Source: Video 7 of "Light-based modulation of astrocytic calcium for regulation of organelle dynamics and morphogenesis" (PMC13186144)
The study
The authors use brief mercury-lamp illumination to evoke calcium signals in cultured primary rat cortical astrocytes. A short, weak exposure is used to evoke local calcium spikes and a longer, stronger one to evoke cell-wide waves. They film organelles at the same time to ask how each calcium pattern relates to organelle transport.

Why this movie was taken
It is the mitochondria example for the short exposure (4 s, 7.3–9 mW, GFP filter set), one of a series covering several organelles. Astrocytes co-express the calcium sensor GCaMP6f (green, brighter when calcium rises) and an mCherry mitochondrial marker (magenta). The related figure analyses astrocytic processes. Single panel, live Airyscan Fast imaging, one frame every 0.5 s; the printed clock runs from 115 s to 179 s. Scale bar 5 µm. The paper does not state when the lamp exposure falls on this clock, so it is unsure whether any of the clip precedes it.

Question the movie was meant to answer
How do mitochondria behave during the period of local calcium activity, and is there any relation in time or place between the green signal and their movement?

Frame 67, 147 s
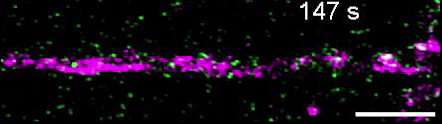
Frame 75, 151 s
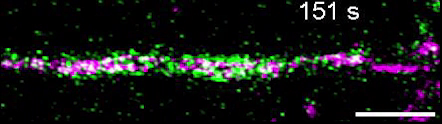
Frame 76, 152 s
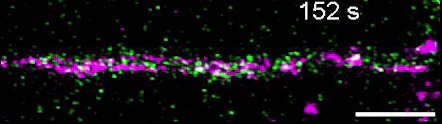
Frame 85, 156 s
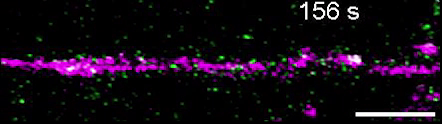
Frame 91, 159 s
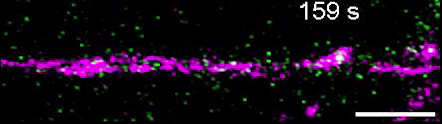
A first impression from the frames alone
A moving mitochondrial body carries its own green-channel signal, which the branch mass already showed before the body left. In the frames, overlapping signal lies on the branch mass at about 142-147 s. It then travels with the compact body at 147, 149, 156-162 and 166-167 s while the surrounding process is near baseline. Equally bright mitochondria lack it, so simple bleed-through is unlikely. The signal is not constant: it is weak at 155 s, strong again at 156 s and faint after about 167 s. Constant autofluorescence would need focus or noise to explain that. Inferred options are a mitochondrion joined to a lysosome or mitophagic body, sensor trapped in or on the organelle, or a calcium-rich nanodomain at a travelling organelle contact. If it reports calcium, it would be a calcium domain that moves with an organelle and does not stop it.

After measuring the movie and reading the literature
One moving mitochondrial body carries green signal
In one astrocyte process, one of two measured travelling mitochondria-marked bodies carried its own green signal for about 20 seconds; the film cannot tell whether that green is calcium, trapped sensor, autofluorescence or leak from a very bright red label, though a non-calcium load fits best.

What cannot be answered comes first: there is no GCaMP-free cell, degradation marker, matrix calcium sensor or unclipped data for this body, so the cause of its green signal is untested.

What is seen is clear. In one astrocyte process, one of two measured travelling mitochondria-marked bodies draws its own line in the green kymograph, from the branched end at frame 66 toward the dense mitochondria near frame 108, copying the pauses and runs of the mCherry track. Green at the mCherry peak is about 104, against 28 in equally bright and clipped pixels and 18-26 at the same places at other times. It is in the top 5% in 28 of 34 testable frames and fails in six. The other traveller has 24, though it is somewhat dimmer in mCherry. A green spot sits on the branch mass from about frames 22 to 64 and is gone after departure; the hand-over was viewed but not tracked.

The calcium reading is weaker. The signal lasts over 20 s while cytosolic events last one or two, and its fluctuation has no memory between frames. A stationary green-rich corner spot fluctuates almost as much (CV 0.33 against 0.37), so the flicker does not rule out a constant source. Neither does it prove one: event-filled cytosol is steadier, the corner spot itself drifts and brightens at some events, and the branch spot was faint at first. The body's one high frame at the 151 s event is within its scatter.

Bleed-through is unlikely at displayed intensity, but about half the body is clipped in mCherry. No second moving example was found in four testable movies. Video 6 has one near-stationary round body with nearly twice the green of matched mitochondria at rest, while another mitochondrion there is not green-rich. LAMP1 and Rab5 movies show none; the peroxisome movie has a stationary green point.

My best guess, about 62%, is a non-calcium green load on a compact body: a neutral mitophagic body, trapped sensor or autofluorescent granule. Neutral red-and-green autophagic bodies are known (PMC8732932), so what is left as new is a single unidentified case. Lamp photoconversion of GCaMP (PMC4575167) fits poorly. The source paper does not mention the body in the passages searched, and Fig. 3 I shows mitochondria alone. The practical point is modest: in this movie, green on a moving organelle need not be a calcium event.

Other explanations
1. mCherry bleed-through from a body far brighter than the clip level: ~15%. For: about half the body is clipped; v6 averages show mitochondria-shaped green; the control traveller is dimmer. Against: green at least 3-4 times that of mCherry- and clipping-matched pixels. The zero correlation with mCherry is weak evidence because of clipping.
2. Calcium domain or high-calcium organelle or contact moving with the body: ~13%. For: GCaMP channel; branch spot grows after the second event; green 189 at the 151 s event. Against: lasts >20 s where cytosolic events last ~1-2 s; no calcium-like time course; 189 lies 1.7 SD above the mean 116, so no response is shown.
3. GCaMP bound to or leaked into one damaged, otherwise ordinary mitochondrion: ~7%. No direct test.
4. Lamp photoconversion of GCaMP making a GCaMP-rich body look red (PMC4575167): ~2%. Lamp band overlaps; but conversion there took ~20 s to minutes and the exposure here is 4 s; the green-rich corner spot is not strongly red.
5. Compression, registration or speckle: <1%, given the two-channel track and shifted-time controls.

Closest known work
Nearest opened: PMC8732932 (passages). Tandem red-green LC3 or synuclein in HEK293T cells (time-lapse) and primary astrocytes (fixed, distribution). Same: compact bodies in both colours, neutral bodies keep green, vesicles move. Differs: autophagy tags, no mitochondrial marker, no GCaMP. What is left as new: one unidentified mitochondria-marked body with GCaMP-channel signal travelling in an astrocyte process; small.
PMC4575167 (passages opened): GCaMP3/5/6 convert green to red under 450-500 nm light. Same: blue mercury lamp and GCaMP. Differs: longer exposure, no moving body.
PMC10067636 (search listing only): autofluorescence in lysosomes of brain cells including astrocytes; tissue, no transport.
PMC6961211 (search listing only): mito-QC, GFP quenched in lysosomes leaving red only; our body keeps green, so if mitophagic it is not fully acidified (inference).
Searches 28, 29, 33 and 34 listed no paper on a calcium domain moving with an astrocyte mitochondrion; these match titles and abstracts only.

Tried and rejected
Random speckle: rejected by shifted-time controls and the continuous track. Bleed-through at displayed mCherry intensity: rejected; above the clip level left open. Real blinking: not shown, not excluded. Focus as cause of flicker: no correlation with mCherry, weakened by clipping. First v6 tracking followed another mitochondrion, green 41 against 40 matched; kept as a negative, round body retracked in a check. v1 as GCaMP-only control: masked display, unusable. Corner spot as calcium-insensitive control: failed, it brightens at some events and drifts upward; used only as a noise comparison.

